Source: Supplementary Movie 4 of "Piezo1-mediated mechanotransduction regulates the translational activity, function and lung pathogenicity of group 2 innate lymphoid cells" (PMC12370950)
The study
The authors ask whether group 2 innate lymphoid cells (ILC2s), immune cells resident in the lung, sense mechanical cues through the mechanosensitive channel Piezo1, and what this does to their function. They use mechanical stimulation, Yoda1 (a chemical Piezo1 agonist), inhibitors, knockdown and knockout.

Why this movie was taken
It is one of a Yoda1 dose series (0, 1, 5 and 25 µM); this one is 1 µM, as labelled in the frames. Cultured ILC2s, apparently mouse lung cells, were loaded with the calcium dye CAL-520 AM (more fluorescent when intracellular calcium rises) and imaged live by confocal microscopy in a poly-L-lysine-coated chamber. Single panel; fluorescence is shown in false colour, from purple/blue (low) to red (high), scale 0 to 4095. The methods give about 1 frame per second; the file has 121 frames and no printed clock. The moment of Yoda1 addition is not stated. Scale bar 100 µm.

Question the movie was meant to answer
Does intracellular calcium in ILC2s change with 1 µM Yoda1, and if so, when and in which cells?

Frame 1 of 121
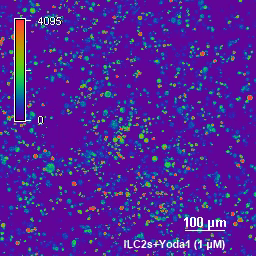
ILC2s are small, round innate lymphocytes that lack antigen receptors. In the lung they respond to epithelial alarmins such as IL-33 by releasing IL-5 and IL-13, and calcium signalling supports that output. At rest, pumps hold cytosolic calcium near 100 nM against a millimolar level outside, so an opening Piezo1 channel lets calcium rush in down its gradient. Piezo1 normally opens under membrane tension. Yoda1 favours its open state and lowers the tension needed, so these settled cells can be tested without being pushed. At 1 µM, a modest dose, the response might be partial, limited to cells with enough channel or enough resting tension.

At this moment the population is very uneven: many cells give low to middling CAL-520 signal, while scattered ones, many of them small, are already near the top of the scale. Because CAL-520 is a single-wavelength dye, this spread could reflect differences in dye loading, focus or cell size as well as calcium. The brightest could be spontaneously active or damaged cells, and the smallest bodies, only a few micrometres across, are probably fragments. Saturated cells cannot report a further rise, so the dimmer ones are the informative ones. Since the time of addition is unknown, this is a starting state, not a proven pre-drug baseline.

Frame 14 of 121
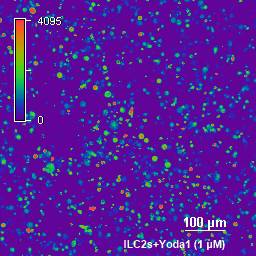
Yoda1 was probably added around frames 11 to 12, about 11 s in, because the population is steady until then and is abruptly rearranged within about two frames. Many small, bright bodies vanish or shift, while the larger round ILC2s hold their places on the poly-L-lysine. This looks like fluid sweeping away loosely attached cells and fragments, so the loss of bright spots is not a fall in calcium. The earlier frames now look like a pre-drug baseline, although this remains an inference.

Among cells that stayed, most keep a similar CAL-520 signal, but a few rise by frame 14. One large cell near the upper-left edge goes from mid-scale to near saturation, and one near the centre climbs more modestly. Calcium entry through Piezo1 could act this fast, but the flow itself would stretch membranes, and a focus shift could also brighten cells. In the 0 µM movie a disturbance at about the same time shifts cells without raising their signal. That favours the drug, although the flow there was gentler and sheared the cells less.

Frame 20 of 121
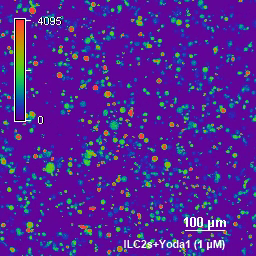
Calcium is now rising across much of the ILC2 population, so the few early responders were the leading edge of a wider response. Over about 6 s, many round cells that hold their places climb from the middle of the CAL-520 scale to near its top, with no obvious return yet. Timing varies: one cell just below the centre nears saturation within a few seconds, while others climb stepwise through frame 20. Some neighbours barely change, and a large dim cell near the centre brightens only a little, staying in the lower third of the scale.

This patchy rise, while some small bright fragments fade, argues against a uniform focus or brightness change. The gradual climb fits Yoda1 reaching the cells and holding Piezo1 open, so that entry outpaces the calcium pumps; release from internal stores may add to it, although in Piezo1-transfected cells the Yoda1 response depends mostly on external calcium (PMC4456433). Staggered onsets probably reflect drug mixing and differences in channel number or membrane tension. A lasting response to the earlier flow is now less likely, since cells given 0 µM Yoda1 stay level over the same period after their own, gentler disturbance.

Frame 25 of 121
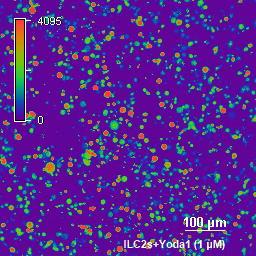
The calcium response is still recruiting ILC2s roughly 13 s after the presumed addition, and the cells that rose first are not recovering. Several mid-scale cells, including two around the centre and one farther right, climb over about 4 to 5 s to near saturation in CAL-520. Such a ramp suggests calcium entry gradually outpacing extrusion, rather than a single abrupt spike. In other cells Yoda1 slows Piezo1 inactivation (PMC4456433), which could explain why early responders stay high, although saturation would hide small declines.

The large dim cell near the centre keeps brightening, to about 40% of the scale, so it is a slow or weak responder. An even larger cell, at lower left, rises further; at about 25 µm it may be a cluster or another cell type. Other neighbours stay flat, probably reflecting differences in channel number, tension or extrusion. New onsets this long after the flow favour the drug over a brief mechanical effect, but do not prove Piezo1 is responsible.

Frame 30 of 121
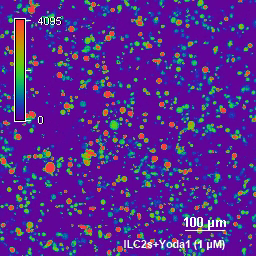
Calcium is still climbing across the ILC2s about 18 s after the presumed Yoda1 addition, and most early responders remain near the top of the CAL-520 scale. Entry, perhaps with store release, apparently still exceeds extrusion. The very large cell or cluster at lower left reaches saturation by about frame 28, completing a ramp of some 15 s that was steepest near its end.

Onset timing differs even between neighbours. One ILC2 just above the large dim cell creeps up from low to a little below mid-scale by about frame 26, then climbs towards the top within about 4 s, although cells roughly 40 µm away responded earlier. Drug mixing should vary little over that distance, so intrinsic differences in Piezo1 number, membrane tension or pumping now seem more likely. The slow creep followed by a faster climb could mean that a small leak reached a threshold, such as store release, but CAL-520 cannot separate sources.

The large dim cell brightens only slightly more, and some small neighbours stay low, so recruitment remains incomplete.

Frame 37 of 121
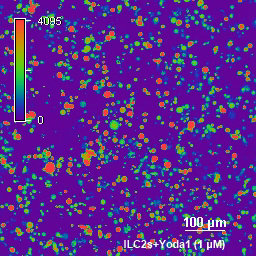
Calcium is still spreading to new ILC2s about 25 s after the presumed Yoda1 addition, but one cell now shows a partial recovery. A large cell right of the centre ramps from the upper-middle of the CAL-520 scale to saturation by about frame 36. One lobe of the cluster left of centre, and a cell touching an early responder farther left, follow the same course. These gradual late rises fit sustained entry outpacing extrusion, and they make a brief response to flow less likely.

By contrast, an ILC2 above and to the right of the large dim cell slips from near the top of the scale to upper-mid over several frames. It keeps its place, so calcium is probably falling there as pumps catch up, channels inactivate or released store calcium is cleared. So not every response is a plateau, and clipping could hide similar falls in saturated cells. The large dim cell barely changes, still a weak responder.

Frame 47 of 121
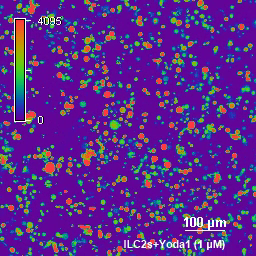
Calcium is still rising in new ILC2s about 35 s after the presumed Yoda1 addition, while many early responders stay near the top of the CAL-520 scale. The late recruits include cells that had been only mid-scale: a large ILC2 right of the centre reaches saturation, one at upper left climbs to near it, and one farther right rises part way. Two others in the lower half, already upper-mid, ramp to the top by about frame 42. Responders and non-responders still sit side by side, which points to intrinsic differences between cells in channel activity, calcium extrusion or a store-release threshold.

The ILC2 that had partly recovered now holds at upper-mid scale, so calcium there has probably settled at a new balance between entry and removal. A small cell near the upper-right edge drops from near the top, another hint of varied recovery. The large dim cell remains essentially flat, so even prolonged exposure has not produced a strong response there.

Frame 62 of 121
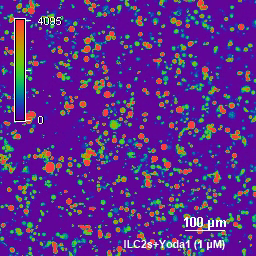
Calcium is still rising in a handful of ILC2s about 50 s after the presumed Yoda1 addition, while most early responders stay near the top of the CAL-520 scale. Recruitment is now sparse, since nearly all cells that respond have already begun to rise. The clearest late climber is an isolated round cell above and to the left of the large dim cell. It starts this interval in the lower third of the scale, creeps to just under halfway by about frame 55, then climbs close to saturation by frame 62. Its dye was therefore adequate, and its earlier dimness probably reflected low calcium. Some apparent non-responders were only late, so a snapshot would undercount responders.

A slow creep that turns into a fast climb suggests a threshold: Piezo1 entry may gradually overcome pumping, or trigger store release. Spontaneous activity, or signals from other cells, could also produce it. In the lower half, a cell touching a saturated one brightens more gradually by about frame 55, as does part of a cluster farther right.

The partly recovered ILC2 remains upper-mid, and the large dim cell barely rises, so responses still diverge.

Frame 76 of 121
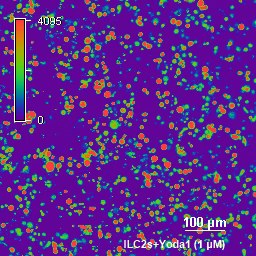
The balance of calcium across the ILC2s has levelled off about 65 s after the presumed Yoda1 addition: a few cells are still rising, but about as many now slip. The clearest new climber lies just below and to the right of the large dim cell: its CAL-520 signal leaves mid-scale around frame 64 and ramps towards the top by about frame 71-76. Another mid-scale cell in the upper half also rises, as does part of a cluster right of the centre. Such late ramps beside flat neighbours again suggest cell-specific differences in entry, extrusion or a store-release threshold.

The isolated cell that climbed by frame 62 stays near saturation for the rest of this interval, so its response is longer than a brief spontaneous spike. Meanwhile, a cluster left of the centre and a few other bright cells slip modestly below it, probably as extrusion catches up or channels inactivate. Dye bleaching should contribute little, because cells in the 0 µM movie keep nearly all their signal for the whole recording. The earlier partly recovered ILC2 and the large dim cell hold steady.

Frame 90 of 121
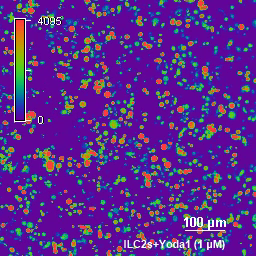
Calcium removal is overtaking entry in more ILC2s about 79 s after the presumed Yoda1 addition, and recruitment has all but stopped. The clearest decline is in the isolated late responder above and to the left of the large dim cell: its CAL-520 signal slips below saturation and eases to upper-mid by frame 90, so its response is a slow transient. Neighbouring ILC2s stay saturated, and cells without Yoda1 in the 0 µM movie barely fade, so dye bleaching is unlikely to explain it. Pumping, channel inactivation or emptying stores could each do so. A few other bright cells, including one in the upper left, also slip modestly.

Against this trend, a large dim cell near the right edge climbs from low to about mid-scale, so late rises still occur. The very large cell or cluster at lower left gains a dimmer margin while its saturated core narrows. The body stays in place and does not bulge, so its more elongated look probably reflects calcium easing at its flanks, and not blebbing.

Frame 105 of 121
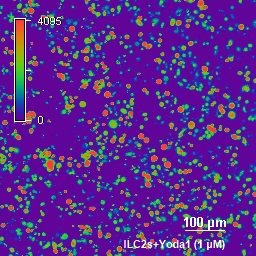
Calcium removal now outweighs new entry in a growing share of ILC2s, about 94 s after the presumed Yoda1 addition, though many cells still stay at the top of the CAL-520 scale. Several cells that keep their places slip gradually from near the top to upper-mid or middle. They include one of an adjacent pair in the upper right, one in the upper left, and a small cell above and right of centre. The isolated late responder eases a little further until about frame 96, then steadies. These slow declines fit pumps catching up as channels inactivate or stores empty. Bleaching should be minor, judging from the 0 µM movie, but clipping may hide similar falls elsewhere.

The large, initially dim cell near the right edge does the opposite, ramping from mid-scale to upper-mid over about 15 s, so a uniform loss of signal cannot be the whole story. Its slow climb, with no sudden jump, suggests modest entry narrowly beating extrusion. The large dim cell near the centre remains flat.

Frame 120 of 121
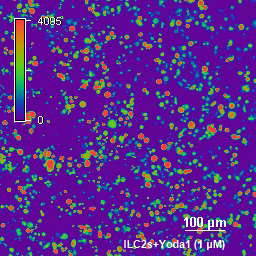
Calcium is still falling slowly in a subset of ILC2s about 109 s after the presumed Yoda1 addition, but many others remain saturated in CAL-520. The very large cell or cluster at lower left keeps only a saturated core within a dimmer margin. The clearest decline is in the late responder just below and to the right of the large dim cell: it slips from upper-mid to about mid-scale, starting around frame 108. A larger cell right of the centre and part of a lower-central cluster also leave saturation. Extrusion has probably overtaken entry there, since fading this large is not seen in the 0 µM cells.

The isolated late responder now holds at upper-mid, suggesting a new balance above its low starting level. The slow climber near the right edge levels off at upper-mid, and the large dim cell stays flat.

Overall, 1 µM Yoda1 was followed by a staggered, incomplete and often prolonged calcium rise. About two thirds of the cells that could be followed rose clearly, while almost none did in the 0 µM movie. That ties the rise to Yoda1 and fits Piezo1 activation, but Piezo1 loss is needed to assign it to the channel.

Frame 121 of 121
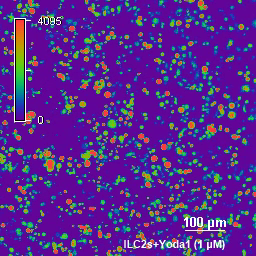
Calcium in the ILC2s does not visibly change over this last second: saturated cells stay at the top of the CAL-520 scale, partly recovered ones hold, and the large weak responder near the centre stays around mid-scale. That is expected, since the recoveries seen earlier took many seconds, so one frame is too short to show further extrusion.

The recording therefore ends, about 110 s after the presumed Yoda1 addition, with many cells still high. In those cells entry probably still matches or exceeds pumping, though clipping could hide slow falls, and cells already saturated before addition cannot be counted as responders. Whether calcium would eventually return to its starting level, or whether some cells are overloaded and damaged, cannot be judged from this movie.

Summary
ILC2s keep cytosolic calcium low by pumping it out, so an opened Piezo1 channel can load them quickly; Yoda1 favours the open state without a push. Before about frame 11 the population is steady but uneven in CAL-520 signal. Around frames 11-12 loose bodies are swept away, probably as Yoda1 is added. A few settled cells brighten by frame 14, and many climb to near saturation between frames 14 and 30. Half of the responders have started to rise by about frame 23 and nine in ten by frame 40. A few climb later: one isolated cell creeps up and then rises fast at frames 55-62, and a large cell near the right edge rises mainly from about frame 83 to 105. The population signal peaks around frames 52-70 and then falls slowly. Partial recovery appears in one cell by frame 37 and spreads after about frame 70, probably as extrusion overtakes entry, though many cells remain saturated at frame 121. The large weak responder near the centre rises from about a fifth of the scale to just over half between frames 14 and 50, then roughly holds. Neighbouring cells thus differ in delay, size and duration of response.

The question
Yes, calcium changes. Among cells that stayed in place after the flow and were not already bright, about two thirds (186 of 279) rose by more than a fifth of the scale, starting within 2-3 s in a few cells and spreading over the next 20-35 s. Frames 1 and 14 against 25 and 47 show it. The same measure finds 2 of 251 cells in the 0 µM movie, where a gentler disturbance came at a similar time, so Yoda1 and not flow or handling is the likely cause. Most responders still held over half their rise at the end. Three limits remain: the addition time is inferred, cells bright at the start are clipped, and cells lost or moved by the flow are not counted. Whether Piezo1 is responsible needs knockout cells.

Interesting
First, onset is strongly staggered and shows no spread across the field or similarity between nearest neighbours, so a moving drug front is a poor explanation. In the 5 and 25 µM movies the middle cell starts about 7 s after the disturbance, against about 12 s here. This fits a slow, dose-dependent entry that each cell must push past its own pumping capacity or threshold. The isolated cell, creeping for tens of seconds before its fast climb, is an example. Store release could provide the threshold, but in Piezo1-transfected cells emptying stores hardly reduces the Yoda1 response, while removing external calcium does (PMC4456433). Cells in the paper's 5 µM movie with BAPTA do not rise, although no addition is visible there. Testing thapsigargin and calcium-free medium in ILC2s would separate the sources.

Second, some cells partly recover to a level above their start while others stay saturated. Pump capacity, channel inactivation or store emptying could differ. I am fairly sure of the divergence, because cells in the 0 µM movie barely fade, so bleaching is small. A ratiometric or lower-affinity dye, with Yoda1 washout, would test it.

Third, large cells, some 15-25 µm across, behave differently: one climbs slowly from about frame 83, one stops near mid-scale, and the one at lower left saturates by about frame 28 and later dims at its flanks around a saturated core. They could be activated ILC2s, other cell types or clusters. Brightfield and lineage markers would help.

